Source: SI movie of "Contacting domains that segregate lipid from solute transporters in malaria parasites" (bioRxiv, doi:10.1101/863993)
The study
The authors use electron and light microscopy of Plasmodium falciparum growing inside human red blood cells to ask how the interface between parasite and host cell is organised. The parasite sits in a vacuole, bounded by the parasitophorous vacuolar membrane (PVM), which lies around the parasite's own plasma membrane. They compare where transport proteins sit at this interface.

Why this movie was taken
It is a live view of EXP2, a PVM channel for nutrients and protein export, tagged at its endogenous copy with mNeonGreen (green). Only this colour is shown; the red blood cell is not visible. Each frame is a Z-projection of a stack of the PVM face closest to the coverslip, in one parasite. The methods describe live trophozoites, Airyscan confocal imaging and about 35-36 °C; the caption does not confirm these for this movie, or say whether the line also carried a red vacuole marker. No drug treatment is mentioned. The printed clock runs from 0.00 to 8.28 s over 32 frames, about 0.27 s apart if evenly spaced. Scale bar 1 µm.

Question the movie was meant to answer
How is EXP2 distributed over this face of the PVM, and does the distribution change or stay the same over several seconds?

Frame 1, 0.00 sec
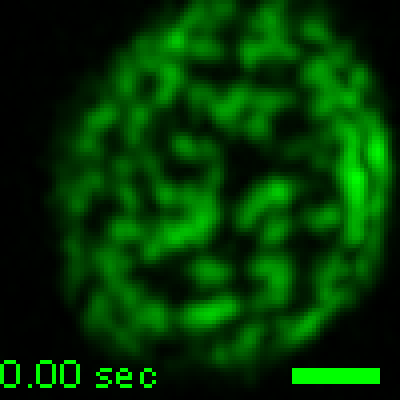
A malaria parasite inside its red blood cell takes in nutrients and exports proteins across two closely spaced membranes: its own plasma membrane and, outside that, the PVM. Other work shows that EXP2 forms an oligomeric pore in the PVM. Alone it passes small solutes; joined to HSP101 and PTEX150 it forms PTEX, which threads unfolded proteins into the host cell. EXP2-mNeonGreen reports both pools, so its signal shows where the channel sits, not which job it is doing or whether it is open.

EXP2 is already unevenly spread over this face of the vacuole, which is nearly 4 µm across. It gathers into short bands, curved strips and patches, mostly about 0.2 µm across their narrow axis at half-brightness and rarely over 0.3 µm, partly joined into a network around EXP2-poor gaps up to roughly half a micrometre. Such widths approach the likely optical limit, so real domains may be narrower. The stronger bands along one flank may be richer in EXP2, or may be steeply curved membrane stacked by the projection. The PVM probably continues across the gaps, but no general membrane marker shows this.

Freely diffusing channels should mix over such short distances within seconds, so the coming frames test whether something holds them in domains. Membrane spacing is one candidate: in other work on this parasite the two membranes alternate between wide zones (20–40 nm) and narrow contacts (about 9 nm) [PMC13042079]. One frame cannot tell a stable pattern from a passing one.

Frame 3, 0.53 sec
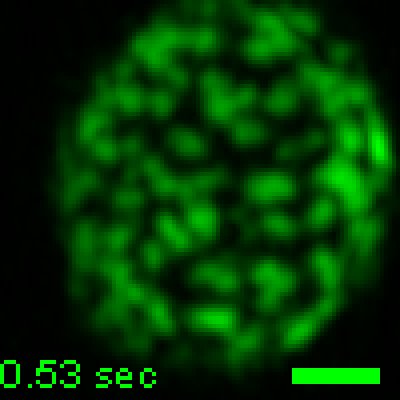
EXP2 stays concentrated in separate domains, but the domains change shape within half a second, so the pattern behaves more like a fluid than a rigid lattice. Near the middle of this face, a slanted band draws into a rounded patch with a small satellite by 0.27 s. By 0.53 s it is a wider oval and the satellite has faded. The long curved strip beside it breaks into two or three patches, while the flank band shortens and broadens. Several neighbouring patches can still be followed almost in place, and EXP2-poor gaps persist between them.

If EXP2 diffuses like other large membrane complexes, roughly 0.1 µm²/s, it could cross these gaps in about this time. The surviving contrast therefore hints at confinement with movable borders, perhaps shifting zones of membrane spacing. Undulation of the PVM, or noise in such fast stacks, could explain some of the reshaping, and exchange of EXP2 between patches cannot be seen here.

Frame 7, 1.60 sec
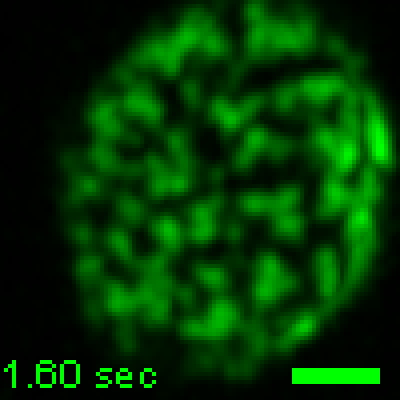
EXP2 domains now join and separate within about a second, yet the channel does not spread evenly over this face of the vacuole. Near the middle, the oval patch rounds up, tilts and lengthens, then joins the patch below it by 1.60 s. Above it, two neighbouring patches run together into one slanted band by 0.80 s, then come apart again by 1.33 s. The broad flank patch briefly extends a strip inward at 1.07 s and then breaks into narrower pieces. Several patches, including some toward the lower edge, stay roughly in place while changing outline.

EXP2-poor gaps also shift and change shape, but domain width stays similar. At the diffusion rate assumed earlier, channels could travel nearly 1 µm in 1.6 s, so the lasting contrast strengthens the case for confinement, though slow, crowded EXP2 could also explain it. Movable zones of close membrane apposition could probably reshape the EXP2 regions this way. PVM undulation remains possible, and joined outlines do not prove that channels mix.

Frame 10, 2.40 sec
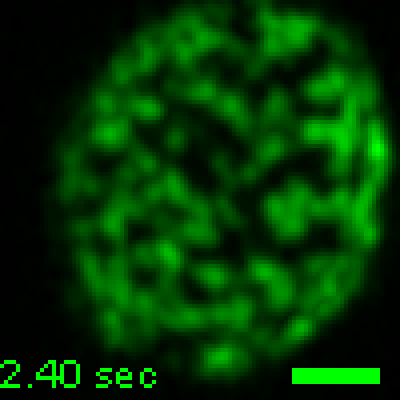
EXP2 regions keep remodelling without dispersing, and some rearrangements now last over several successive stacks. Inward from the strong flank, a lobed band gathers by 2.14 s into a compact patch roughly 0.6 µm across, then keeps both its bulk and a bridge to the flank through 2.40 s. Patches along that flank fuse into a long strip by 1.87 s, which retracts from its lower end into a branched shape, while the EXP2-poor gap beside it widens and then becomes a slanted channel. Near the lower edge, two faint spots become one brighter patch, while another edge patch nearby barely moves.

Changes that carry on from one stack to the next are harder to blame on noise alone. They suit fluid EXP2 regions whose borders move as gaps shift, though local PVM bulging could also do this. Such patchiness probably costs little in nutrient uptake, since small solutes should cross half a micrometre of vacuole within milliseconds.

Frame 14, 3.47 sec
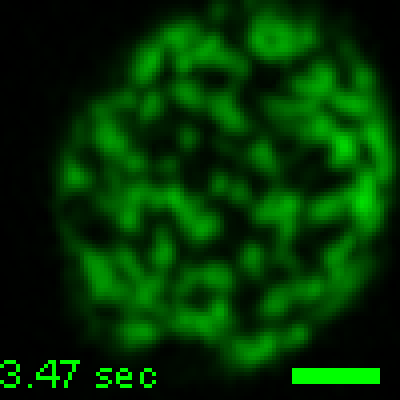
Small EXP2 islands now hold together while their surroundings remodel, which is hard to reconcile with free diffusion. A curved band in the lower half of this face splits by 2.67 s. One piece becomes a round spot about 0.25–0.3 µm wide that stays nearly in place through 3.47 s, and a fainter spot nearer the centre also persists, drifting only slightly. At the diffusion rate assumed earlier, unconfined channels should blur such islands within a few tenths of a second, so a boundary probably retains them, or EXP2 is clustered or much slower than assumed.

Larger regions keep reconnecting. The compact patch inward from the flank spreads along its bridge, then separates from the flank by 3.20 s. Near the lower edge, an oval patch and the band beneath it curve together into a nearly closed ring around an EXP2-poor centre by 3.47 s. EXP2-poor zones can thus become enclosed too, as expected if movable patches of close membrane apposition exclude the channel, although PVM folds could project similarly.

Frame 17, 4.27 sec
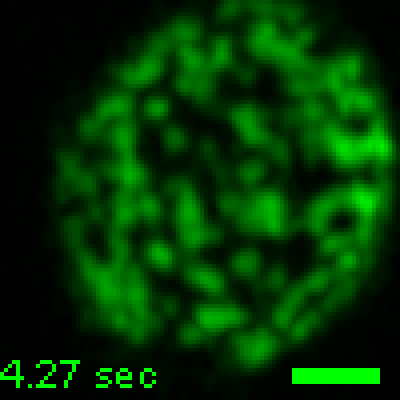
EXP2 regions and EXP2-poor zones keep trading shapes in both directions: enclosed gaps open as new ones close. The near-complete ring by the lower edge has opened by 3.74 s, and its parts briefly reconnect before becoming two separate bars by 4.27 s. Meanwhile a stub beside the strong flank lengthens into an arc and closes around a gap roughly 0.25–0.3 µm wide. Just above, a bright patch stretches into a slanted band toward the lower flank by 4.00 s, then joins the outer flank strip instead.

Other EXP2 domains persist. The compact patch inward from the flank keeps its bulk, and several small round islands stay trackable, shifting at most about 0.15 µm.

Splitting thus accompanies fusion, with no obvious coarsening. Simple droplet-like demixing should favour merging over time, so something probably keeps reshaping the domains, such as shifting contacts between the two membranes or thermal undulation. Four seconds is too short to exclude slow coarsening, and the movie cannot separate these drivers.

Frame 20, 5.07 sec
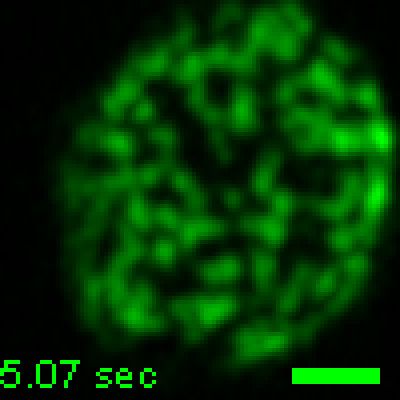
Some small EXP2 domains outlast a passing fusion, while others merge into a neighbour. One round island in the lower half of this face tilts toward the neighbouring band by 4.54 s and joins its foot in a slanted bar by 4.81 s. A round spot then separates within about 0.1 µm of where it began. This suggests local confinement that outlasts a brief bridge, although the spot may not contain the same channels.

The island nearer the centre fares differently. It links upward into a column by 4.54 s, then downward to the compact patch by 4.81 s. That patch, present since about 2.1 s, draws out into branched bands by 5.07 s and loses roughly a fifth of its local signal. Its core can still be followed, so the domain is loosening rather than dispersing.

Beside the strong flank, the small ring opens by 4.54 s. Its inner limb then borders a larger EXP2-poor zone, roughly 0.6 µm across. If such zones are close membrane contacts, they probably enlarge and shift within half a second, though PVM undulation remains possible.

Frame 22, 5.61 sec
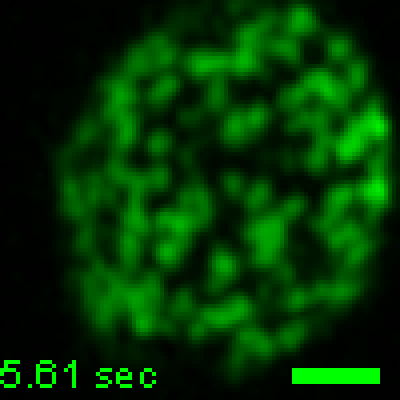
An EXP2 domain can loosen and draw together again without being lost. Inward from the strong flank, the branched bands left at 5.07 s join into one elongated patch by 5.34 s, then thicken into a compact one about 0.4 × 0.6 µm by 5.61 s, while local EXP2 signal rises by about a quarter. Its centre moves only in small steps, yet now lies nearly 0.4 µm from where the patch first gathered at 2.14 s. This looks more like one mobile domain changing shape than a fixed site that favours EXP2. A wider pocket between the membranes that itself drifts would behave this way.

Local retention shows again nearby: an oval domain turns by 5.34 s and bridges to the patch below, then separates as a rounder spot almost where it began. The round island to one side also holds its place, although it is now joined to the band above it.

Toward the flank, a broad EXP2 region splits by 5.61 s into a bright slanted bar and a weaker inner branch, with an EXP2-poor cleft between them. A contact zone pushing between the membranes would have this effect, but so would tilting or folding of the PVM.

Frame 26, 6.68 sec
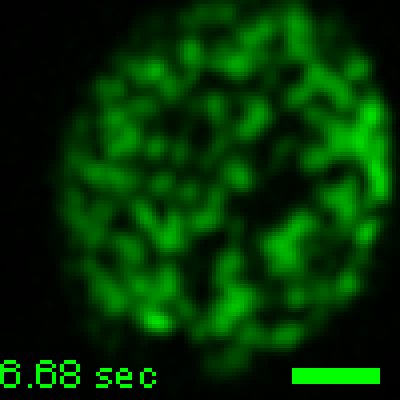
EXP2 domains can also shift as units, not just change outline. The compact patch inward from the strong flank persists and moves about 0.2 µm toward that flank over 1.1 s, while an arm lengthens and shortens above it. Neighbouring islands and the vacuole edge do not shift with it, so movement of the whole parasite is unlikely. Next to it, two small EXP2 spots fuse by 5.87 s, separate at 6.14 s, fuse again by 6.41 s and round up by 6.68 s.

As these domains draw apart, the EXP2-poor zone already lying beside them extends into the space they leave. Its widest part, about 0.65 µm, is no larger than before but now lies about 0.3 µm nearer the patch. A membrane contact that moves rather than simply grows would do this, though PVM undulation would look similar.

Toward the flank, the earlier cleft proves short-lived: the inner branch detaches, then rejoins the flank by 6.41 s. Above it, a ring closes at 6.14 s and opens by 6.41 s. Such reversals suit borders that keep fluctuating rather than domains that steadily merge.

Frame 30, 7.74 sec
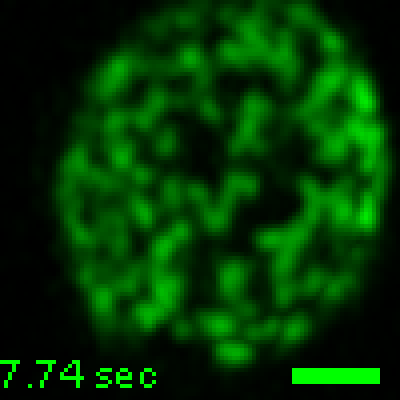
A small EXP2 domain appears to pass from one large region to another, so shape change can carry channels across the vacuole. The lobe on the inner side of the strong flank extends by 6.94 s and pinches off as a round spot by 7.21 s. By 7.74 s it is no longer separate: the neighbouring band now ends in an arm where the spot lay, about 0.3 µm from the lobe's starting point. Probably the spot joined the band, though it could have dispersed as the arm grew.

That band is the former compact patch, which fused with a patch near the flank by 6.94 s and thinned into branches, staying connected since. The adjoining EXP2-poor zone persists.

Near the lower edge, several domains blur into one broad plaque by 7.21–7.48 s, then resolve into a curved band and a separate spot by 7.74 s. Such rapid re-sorting suggests that exclusion from the gaps is actively or thermally renewed, perhaps by shifting membrane contacts, although PVM motion during the stack could also cause the blur.

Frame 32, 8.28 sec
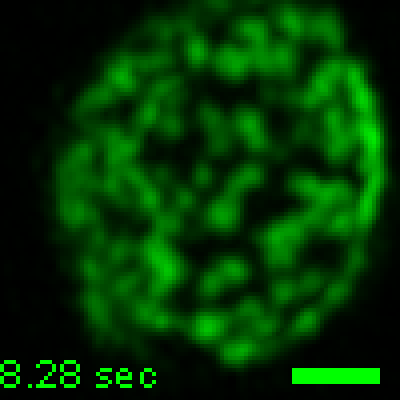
EXP2 ends the movie as it began, segregated into domains of similar width around EXP2-poor gaps, but their arrangement has been rewritten. Inward from the strong flank, the branched band contracts to a compact head by 8.28 s, shedding its lower limb as a separate spot while a broad arm still links it to domains near the flank. Its EXP2 signal hardly changes, so this is reshaping more than new gathering. The domain can be followed stack by stack back to 2.14 s, although the place where it first gathered is now EXP2-poor.

Along the flank, a ring already formed at 7.74 s stays nearly closed through 8.01 s and opens by 8.28 s, while separate patches join into a strip about 1.7 µm long. Near the centre, a V-shaped domain breaks into a round spot and smaller pieces by 8.01 s, then one arm reconnects. In the lower half, an oval domain holds its place within about 0.15 µm while lengthening into two joined lobes.

Over 8 seconds EXP2 neither disperses nor visibly coarsens. The pattern correlates at about 0.7 between successive stacks, 0.4 after 1.1 s, and no better than chance after about 7 s, so segregation outlasts the arrangement. Moving contacts between the two membranes probably exclude EXP2: in other parasites it overlaps a vacuole-lumen marker and avoids PfNCR1, a cholesterol transporter at narrow contacts [PMC13042079]. Testing this here, and separating it from PVM undulation, needs markers for the whole PVM and the vacuole lumen.

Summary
EXP2 forms pores in the PVM that, from other work, pass small solutes and, within PTEX, export proteins into the red blood cell. Its distribution therefore shows where these routes could be, though not which are active. On this parasite, EXP2 is segregated from the first stack (0.00 s) into bands, patches and islands, mostly about 0.2 µm across their narrow axis at half-brightness, around EXP2-poor gaps. Within half a second the domains change shape, and by 1.60 s some have joined and separated. One compact domain inward from the strong flank gathers by 2.14 s and can be followed to 8.28 s. It wanders over about 0.4 µm, loosens into branches around 5.07 s and again by 7.74 s, and draws together at 5.61 and 8.28 s. Rings close and open near the flank and lower edge, while some small islands stay almost in place for seconds. EXP2 ends as segregated as it began, in a new arrangement. Probably the PVM and parasite membrane touch at shifting contacts that exclude EXP2; in other parasites it overlaps a vacuole-lumen marker and avoids a transporter at narrow contacts [PMC13042079]. Undulation of the PVM could also reshape the pattern.

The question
EXP2 is unevenly distributed over this face, in domains partly joined into a network. The type of pattern persists for 8.28 s: domain width and contrast stay nearly constant. Its arrangement does not: the pattern correlates at about 0.7 between successive stacks, 0.4 after 1.1 s and 0.15 after 4 s, and no better than chance after about 7 s. The decline continues smoothly from stack to stack, so noise alone does not explain it. The stacks from 0.00 to 0.53 s show the fast change, and those from 2.67 to 3.47 s show islands that persist. The movie answers the question clearly for this parasite on this timescale, and only partly in general. It cannot show what excludes EXP2, whether membrane fills the gaps, or whether channels exchange between domains. Motion during each stack and noise may exaggerate the fastest changes, and the optical limit may widen the domains.

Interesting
1. One EXP2-rich domain survives about 6 s while moving and changing shape, although the pattern as a whole is rewritten. The place where it first gathered is EXP2-poor by about 7 s, so the domain persists, not a fixed site. Confidence is moderate: its continuity is clear at this frame rate, but it is one domain in one parasite. Longer movies with a vacuole-lumen marker could test whether a wider pocket between the membranes travels with it.

2. EXP2 domains split as well as fuse, with no visible coarsening. Something may keep renewing the borders: active membrane contacts, or thermal undulation. Confidence is high for the splitting and fusing, low for the cause. Measuring domain size over minutes, with and without ATP depletion or actin disruption, alongside a general PVM marker, would help separate these.

3. A round island in the lower half stays nearly in place and separates again after a brief fusion (4.81–5.07 s), then is bridged to its neighbours from 5.34 s. A spot near the flank appears to pass to a neighbouring band (7.21–7.74 s). Local retention may coexist with transfer. Confidence is moderate for the retention, low for the transfer. Photobleaching or single-molecule tracking would show whether channels cross between domains.

